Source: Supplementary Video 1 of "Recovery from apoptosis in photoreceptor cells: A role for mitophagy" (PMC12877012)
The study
The authors expose 661W cells, a murine cone photoreceptor cell line, to a stress that induces apoptosis (staurosporine or hypoxia), then remove the stress and examine cell shape, apoptosis markers and mitochondria.

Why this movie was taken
It is the live-cell imaging of single cells in the staurosporine protocol. Cells in a glass-bottom dish had 15 h of staurosporine (0.05 µM in the standard protocol), were washed with PBS, stained for 2 min with the nuclear dye DRAQ5, given warm complete medium and imaged immediately. There is no untreated control in the movie. Single panel: grey is the transmitted-light view; red is presumably DRAQ5, the only dye mentioned. The teal arrow marks one cell the authors track. Nikon widefield/confocal microscope, 40x; images at about 15-min intervals; the printed clock runs from 0 to 316 min. No scale bar is visible.

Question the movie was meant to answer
What happens to the shape and attachment of individual cells, especially the arrowed one, in the hours after staurosporine is removed?

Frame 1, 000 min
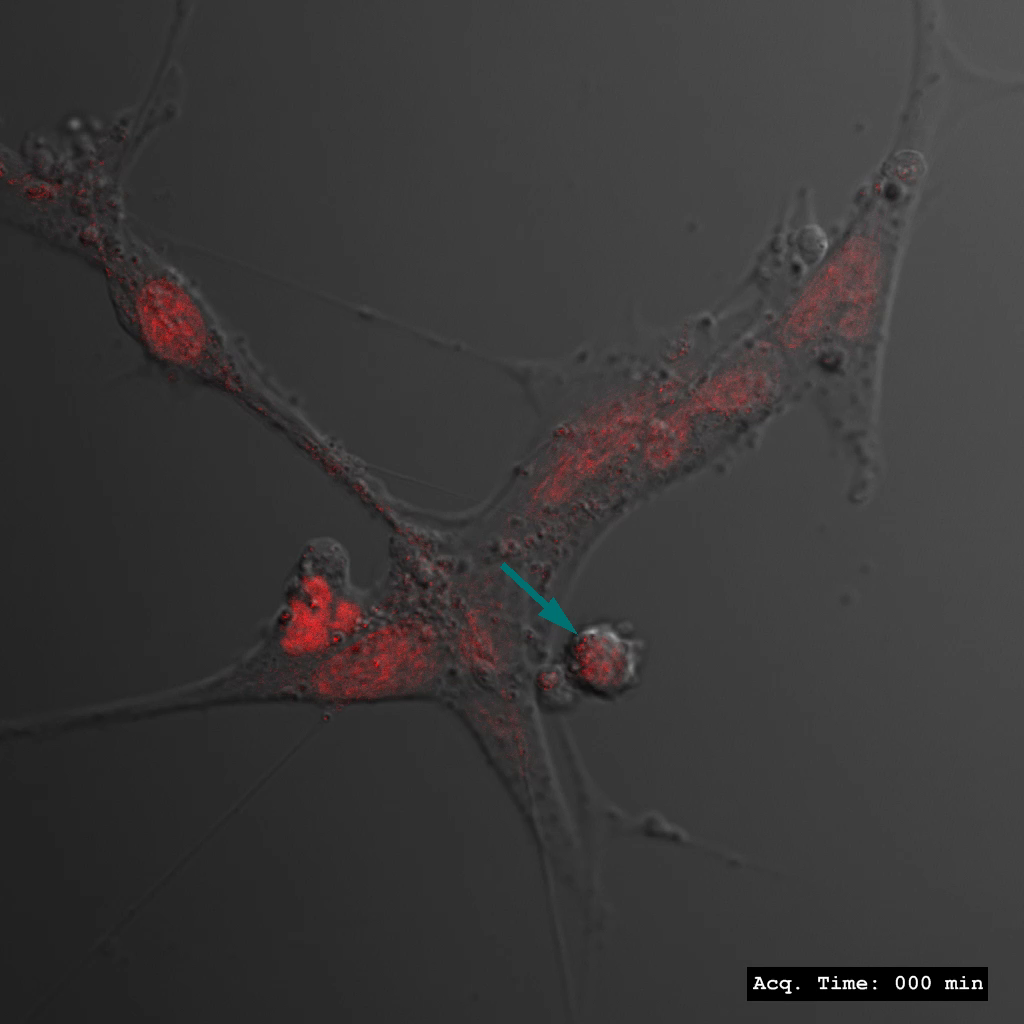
661W cone-like cells normally lie flat, held to the glass by integrin adhesions and tensioned actin. Staurosporine inhibits many kinases, including those that maintain this cytoskeleton, and in other cells it also triggers mitochondrial apoptosis, in which caspases drive rounding, blebbing and chromatin condensation. Washing it out asks whether cells that already look apoptotic are committed to die or can rebuild their shape and grip.

At the start of recovery, the cells are stressed to different degrees. Most remain attached, but their bodies have drawn into narrow strands joined by long, thin processes, with granules and small blebs along their edges. This fits lost actin tension and retraction around remaining anchorage points. In other work, though, staurosporine gave 661W cells raised, round bodies and neurite-like processes with little death in 24 h [PMC4684327], so such shapes alone do not show apoptosis. Their nuclei are mostly large and oval with diffuse, presumed DRAQ5 signal, so their chromatin is not grossly condensed. One cell beside the central cluster has a bright, lobed nucleus, suggesting compacted or fragmenting chromatin, although after only 2 min of staining, uneven dye entry could contribute.

The arrowed cell is small, round and rough-surfaced, with no visible spread edge; it sits against the cluster. Its dye fills a single compact disc, less than half as long as the nearest oval nucleus but no brighter, which could be a rounded or a partly condensed nucleus. A small blebbed body holding its own spot of dye lies between this cell and the cluster, possibly an apoptotic fragment. DRAQ5 enters living and dead cells alike, so staining alone cannot tell whether the arrowed cell is viable.

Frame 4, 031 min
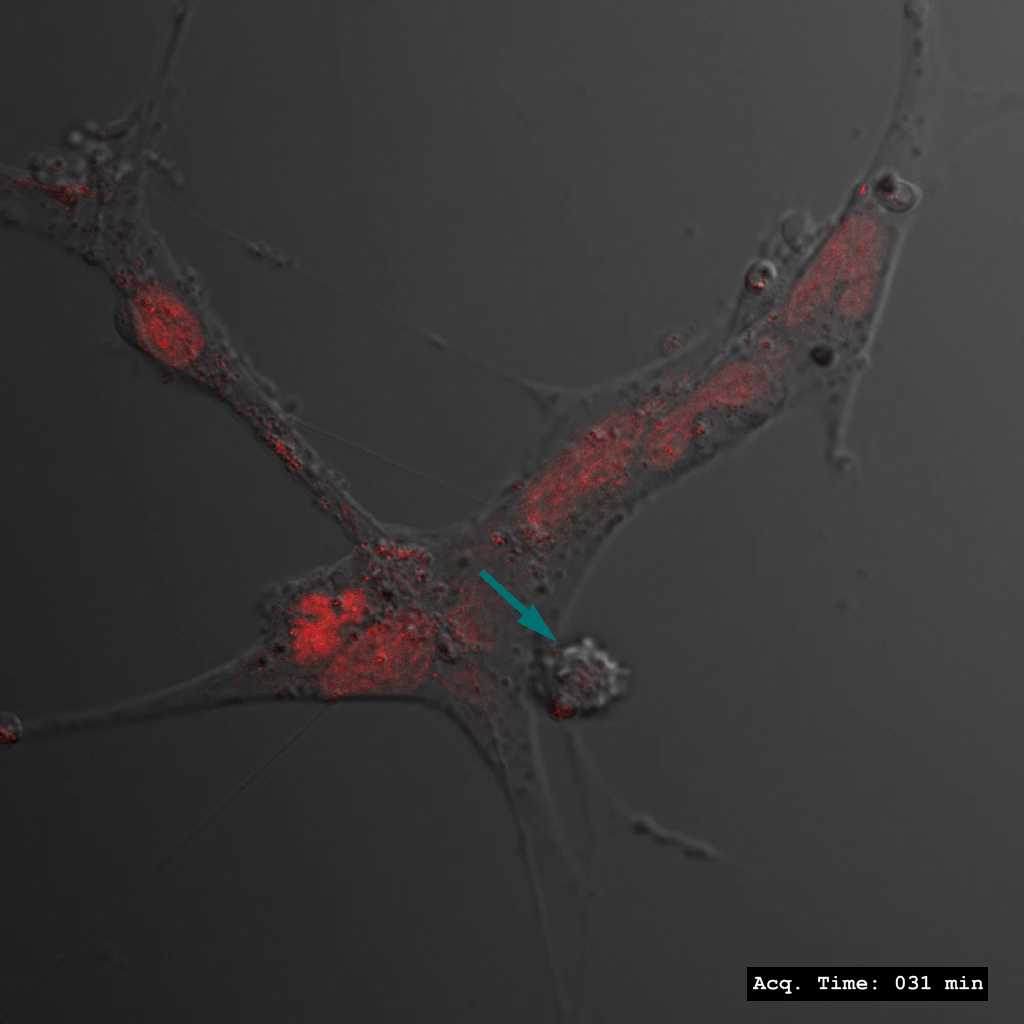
Within half an hour of washout, the cell with the bright, lobed nucleus begins to regain its shape, while the arrowed cell stays rounded. The lobed-nucleus cell's large bulge breaks up into smaller blebs by 16 min. By 31 min its body lies low against the cluster, with a smoother edge bridging to its neighbours. Blebs generally retract when actin and myosin rebuild beneath the membrane, so kinase signalling to the cortex is probably recovering. Its nucleus remains bright and lobed but has not fragmented further, which weakens my earlier suggestion of collapsing chromatin; a misshapen, lobed nucleus is also possible.

The arrowed cell still touches the cluster, but small knobs now cover its surface and no spread edge has formed. Its cortex is probably still unstable, or active in blebbing. The small dye-bearing body beside it breaks into blebs by 16 min and is pressed against its underside by 31 min, so it may be a fragment of this cell or debris stuck to it. The cell's own nuclear signal fades sharply only after 16 min, but with its upper surface now in focus, the nucleus may simply be out of plane, so this is not evidence of DNA loss.

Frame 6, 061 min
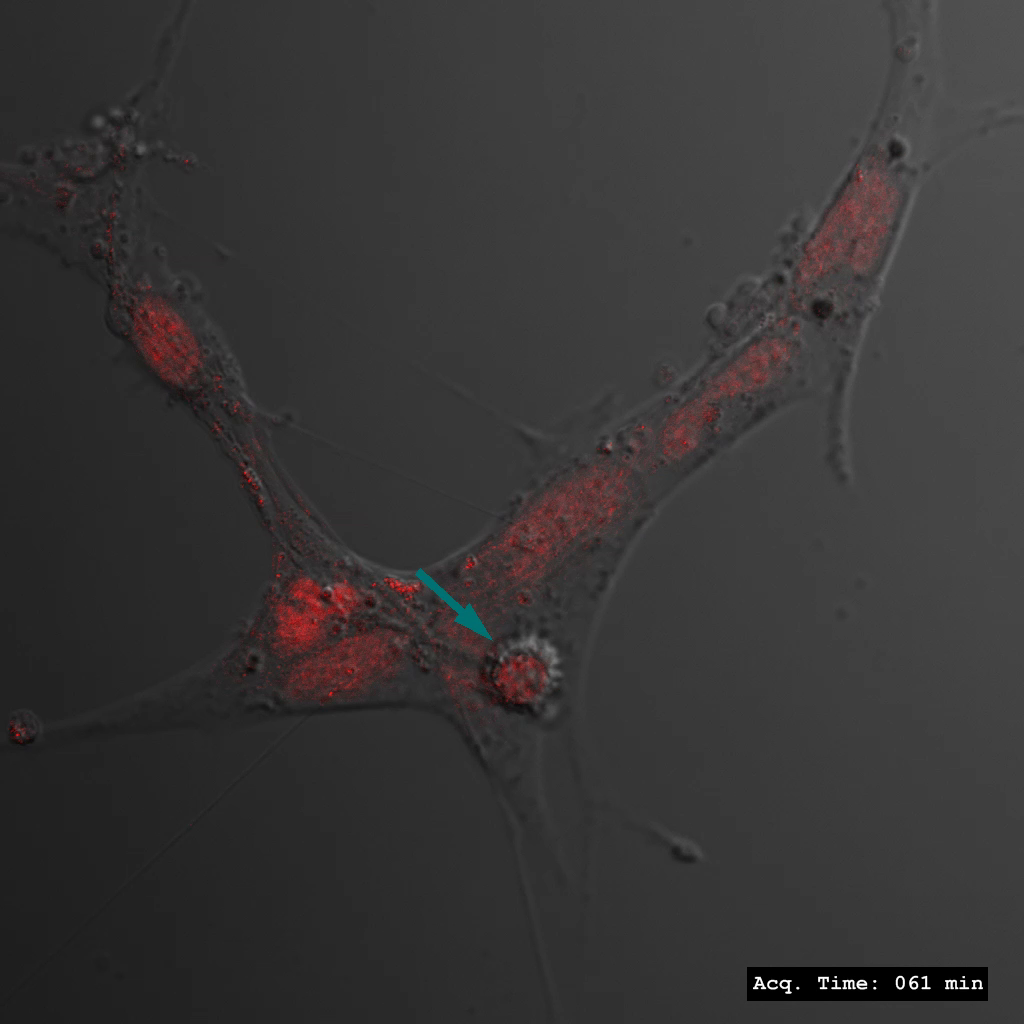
The attached cells are spreading and rebuilding tension, while the arrowed cell is still round and seems to be riding on its neighbours rather than gripping the glass. Along the cluster's inner margin, the narrow strand broadens into a smooth, concave sheet with faint lengthwise fibres. In other adherent cells, such arcs reflect actomyosin pulling between adhesions, so contractility and anchorage are probably both returning.

A neighbour's thin margin now extends past the arrowed cell, which has shifted inward over the cluster, mostly by 46 min. The small dye-bearing body is on the cell's opposite side by then, so the cell may have rolled with it attached, consistent with weak adhesion. By 61 min only a blurred, dye-free bleb remains there, so the dye has left the focal plane, been lost or been taken in. The cell's knobs now form a fringe of short projections, which could be blebs or folded membrane and are not yet a spreading edge.

The arrowed cell's round nucleus is visible again as a single mass, supporting a focus change rather than DNA loss at 31 min. Its compact outline, and the dye-bearing body if that came from this cell, still leave early chromatin condensation or fragmentation possible. The neighbour's lobed nucleus looks slightly more filled out, again arguing against progressive fragmentation.

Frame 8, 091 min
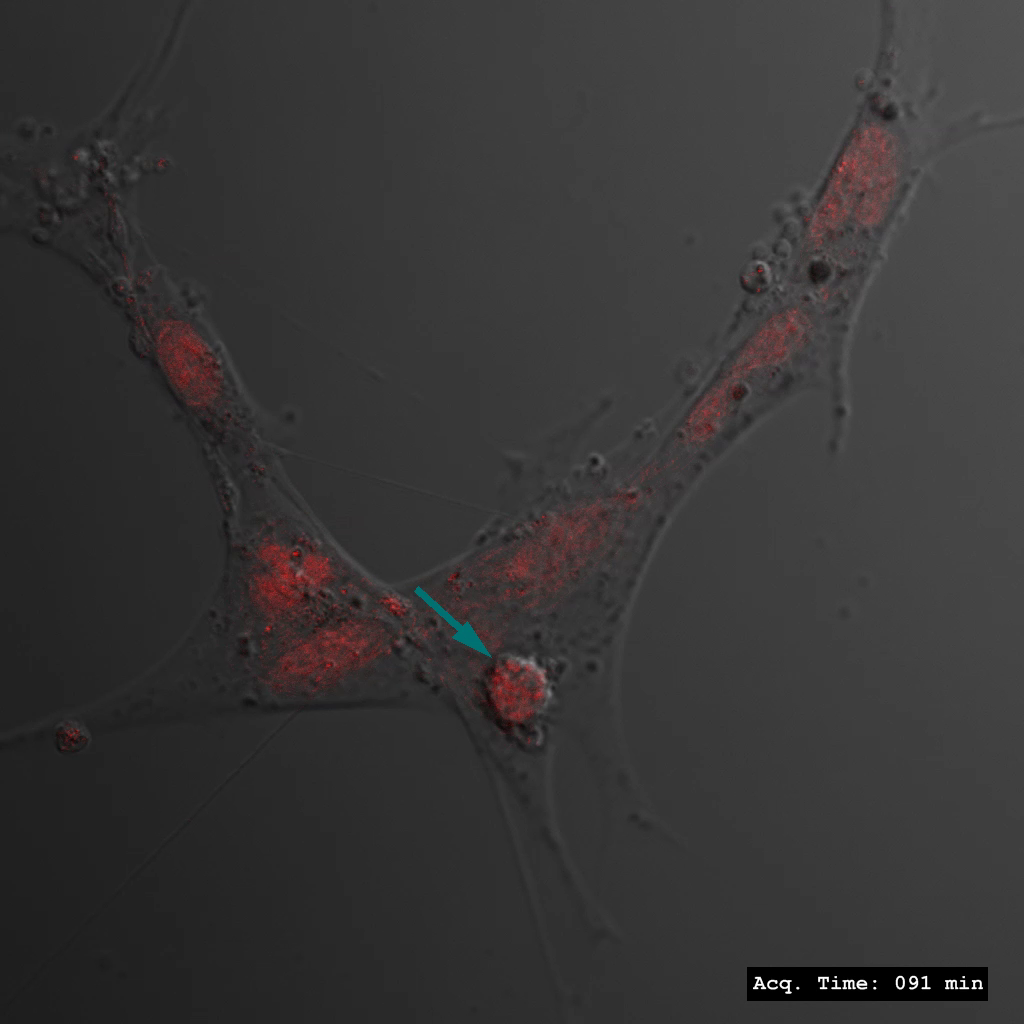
The attached cells keep rebuilding their bodies, and the arrowed cell's surface begins to calm, though it has not reattached. The strand between the upper cell and the lobed-nucleus cell widens into a sheet with a concave edge as their nuclei draw closer. Cytoplasm is probably flowing back into the narrowed strand while restored actomyosin pulls between adhesions. On the arrowed cell's far side, the sheet also broadens outward.

The lobed nucleus becomes broader and its DRAQ5 signal more even, closer to its neighbours'. This fits a nucleus flattening as its cell spreads, and argues further against chromatin collapse, though dye redistribution or focus could contribute.

The arrowed cell loses much of its fringe of projections, leaving a shorter rim and a small clump of blebs on one side. Probably its cortex is regaining grip on the membrane. Its nuclear signal now fills most of the outline without clear fragments; a focus change could enlarge it. No spread edge is visible, so rescue remains unproven.

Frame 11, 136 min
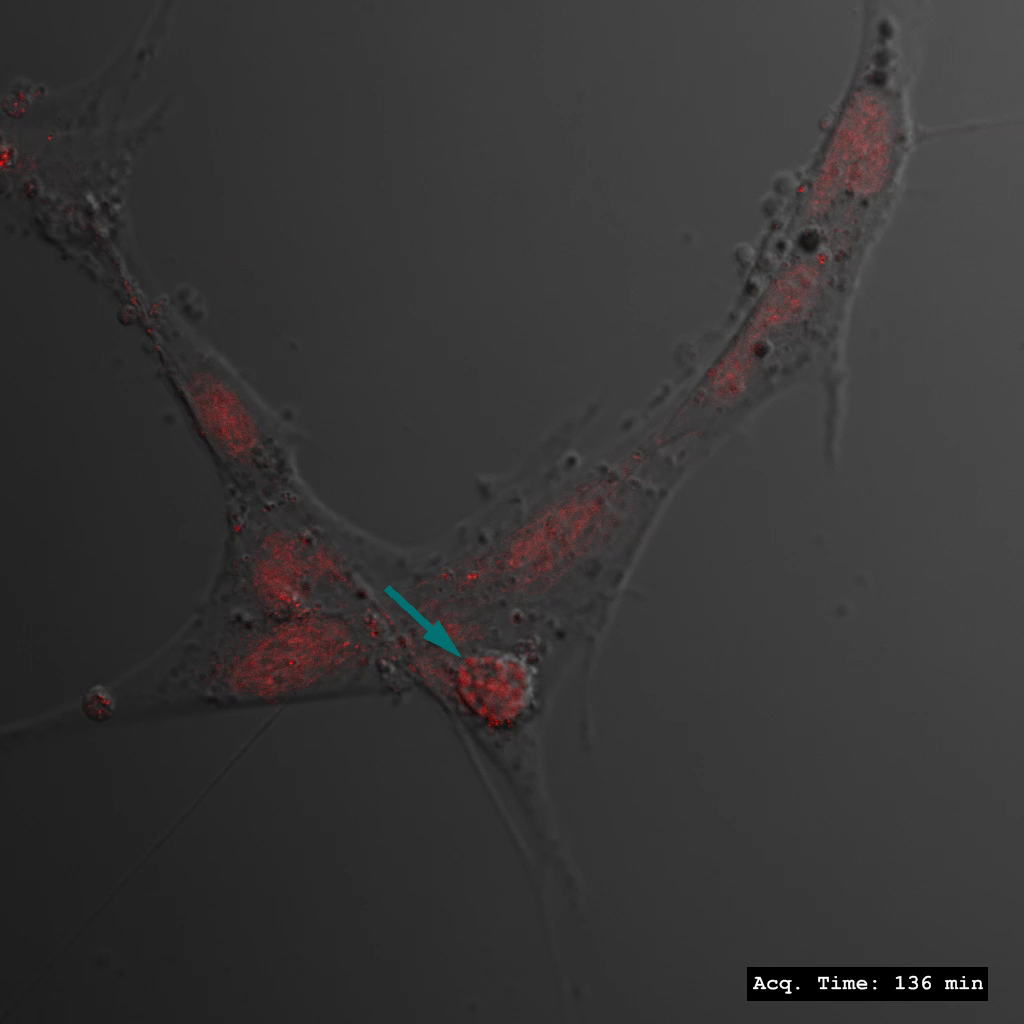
The arrowed cell's surface keeps settling and its body broadens a little, though it is still perched on its neighbours with no spread edge. The fringe shrinks to a rough rim on one side, and the round outline becomes wider and more angular, mostly after 106 min, as if the cortex were beginning to hold the membrane and relax outward. The presumed DRAQ5 signal reaches almost to the cell edge, interrupted by round dark gaps. These could be vacuoles excluding dye that has stained cytoplasm as well as DNA, so I should not have treated the whole signal as nucleus at 91 min; chromatin state is unclear.

The attached cells pull the cluster together. The sharp notch between its two arms fills with a broad, concave sheet, and the upper cell's nucleus moves toward the junction. Meanwhile the margin beyond the arrowed cell draws in, so recovery here is redistribution under tension, probably actomyosin-driven, rather than uniform spreading. The lobed nucleus dims toward its neighbours' level without fragmenting.

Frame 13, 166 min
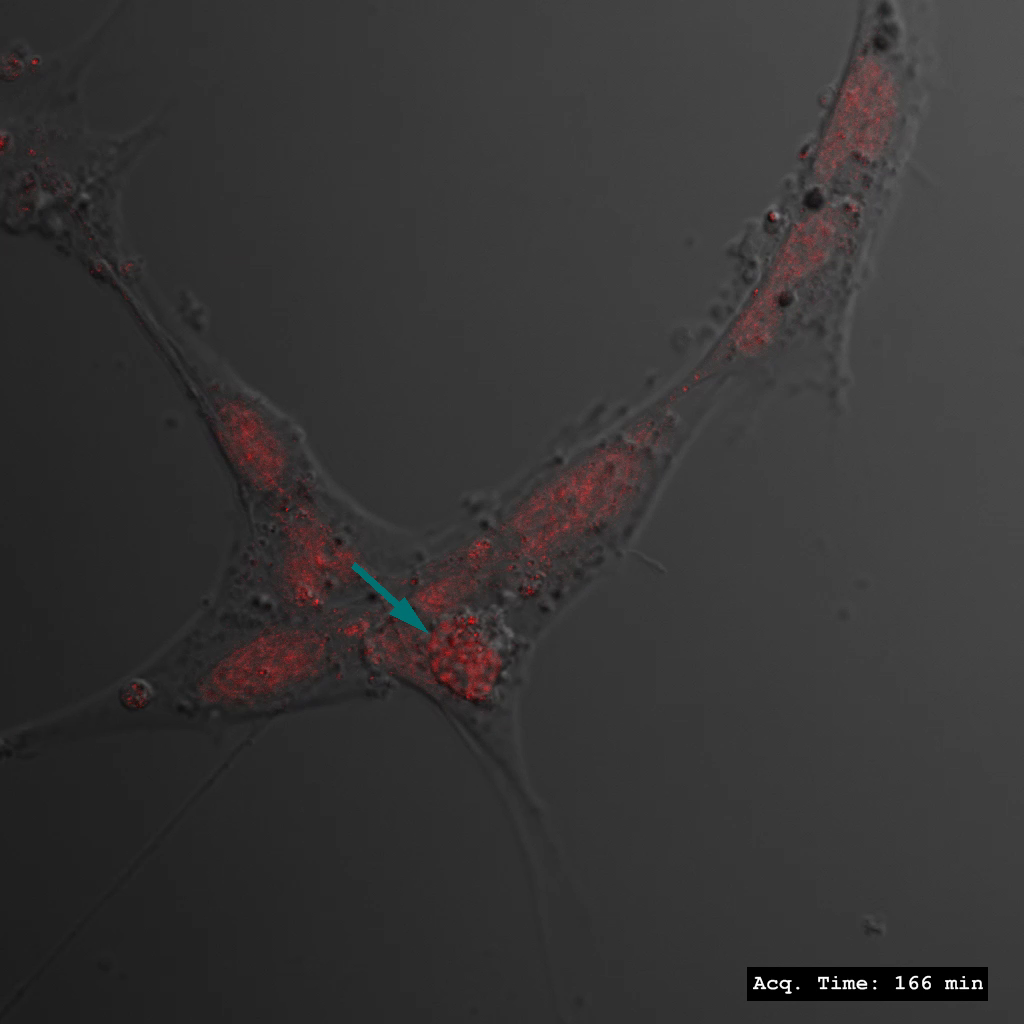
The arrowed cell is still rounded, and its surface becomes active again instead of continuing to settle. By 151 min, knobs return around its rim, and by 166 min they gather into a larger clump on its outer side, so I read the earlier calming as recovery of the cortex too readily. Renewed blebbing probably means that membrane and actin cortex are still separating locally. It can occur in dying cells and in cells about to spread, so it does not settle the cell's fate. The patchy stain persists without clear separate fragments.

The cell is carried inward with the cluster, and two paler, nucleus-like areas beside it become distinct, perhaps partly through focus, supporting its position on or among neighbours.

The attached cells are remodelling under tension. The upper cell's nucleus moves toward the junction as its trailing strand thins, while nuclei along the other arm shift outward. Several fine side processes shorten or disappear, probably as weak adhesions release and contractile actin concentrates pull along the main arms.

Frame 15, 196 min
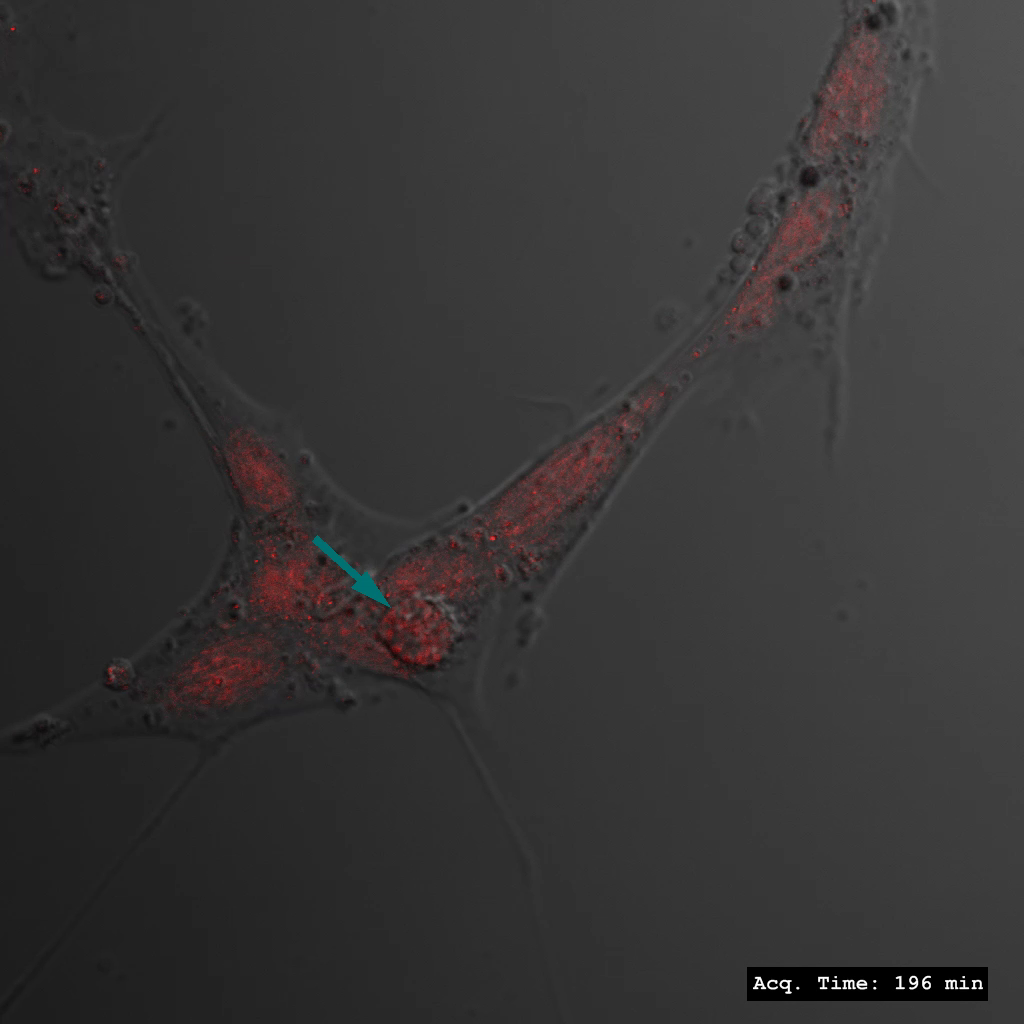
The arrowed cell pulls itself into a compact, smoother sphere, still without gripping the glass. Its outline is irregular and blebbing through 181 min, then by 196 min becomes round and sharply bounded, with only a small clump of blebs left on one side. Membrane and actin cortex are probably re-engaging under more even tension, though a dying cell can also stop blebbing. The broadening I read at 136 min as outward relaxation did not last. Dye remains patchy around dark gaps, with no clear separate fragments, so chromatin state is still uncertain.

The cell rides farther inward as the outer margin beside it retracts, leaving small blebs or debris outside the cell edge. Meanwhile the neighbouring arm narrows and loses most of the small blebs along its inner edge, and its nuclei stay oval and intact. This fits contractile actin straightening cells that are still anchored. Farther out on the same arm, a row of blebs already present earlier persists along one edge, while a thin sheet spreads from the opposite edge over open glass, probably driven by actin assembly. Blebbing and spreading thus coexist on one stretch of the arm, so recovery remains uneven.

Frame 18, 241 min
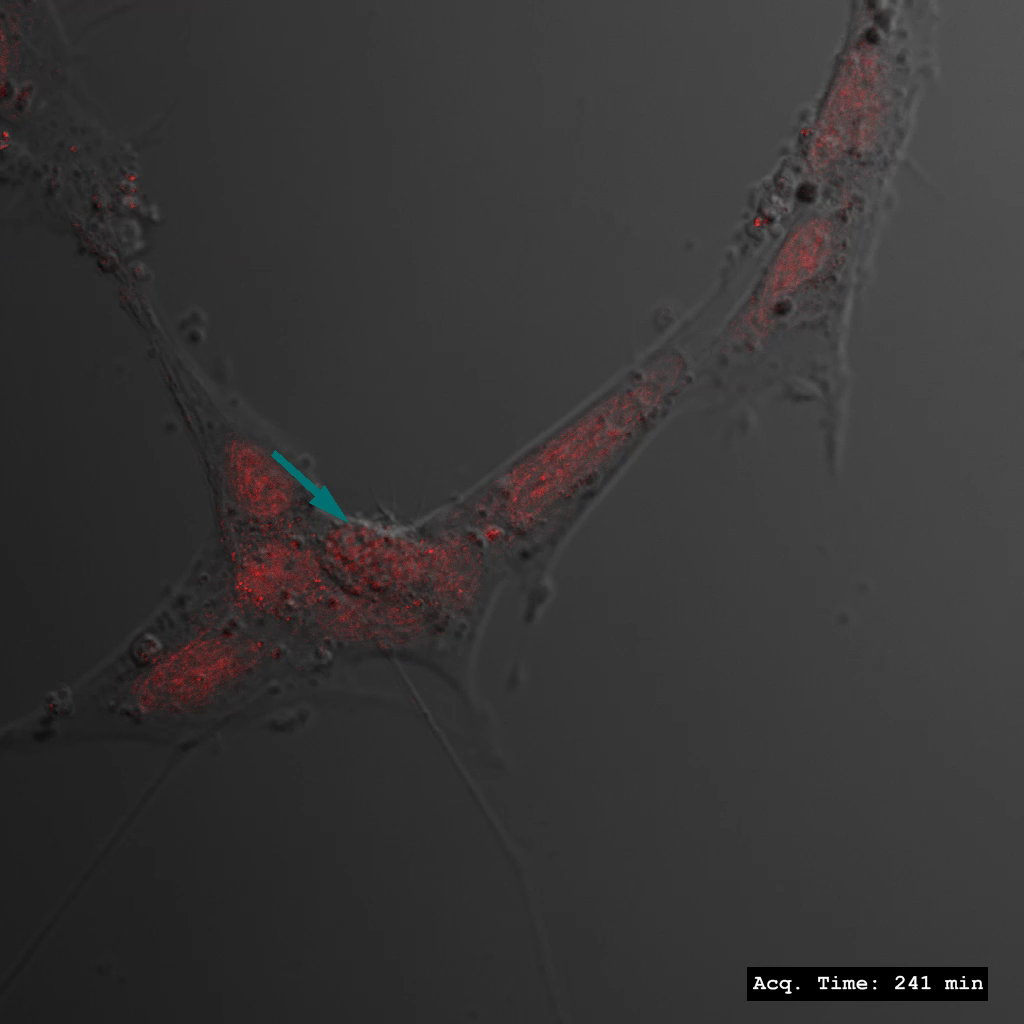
The arrowed cell gives up its spherical shape and begins to spread, its first convincing sign of shape recovery. It is still round at 211 min, though softer-edged. By 226 min it is lower and irregular, and by 241 min it lies elongated along the concave margin between the cluster's arms, with a ruffled rim and fine spikes over the free edge. These projections look more like ruffles and filopodia than blebs, so actin polymerisation is probably now pushing membrane outward, perhaps with new adhesions holding it. The cell moves across the neighbouring nuclei rather than simply with them, which suggests crawling, though rolling could contribute.

The tight sphere at 196 min was therefore reversible. The cell's dye stays patchy but spreads into a broader area that blends with its neighbours, without obvious condensed fragments. Flattening fits, but overlapping cells hide its borders and nucleus, so attachment to glass remains unproven and partial engulfment possible. Neighbouring nuclei stay intact, while blebs persist on the outer arms.

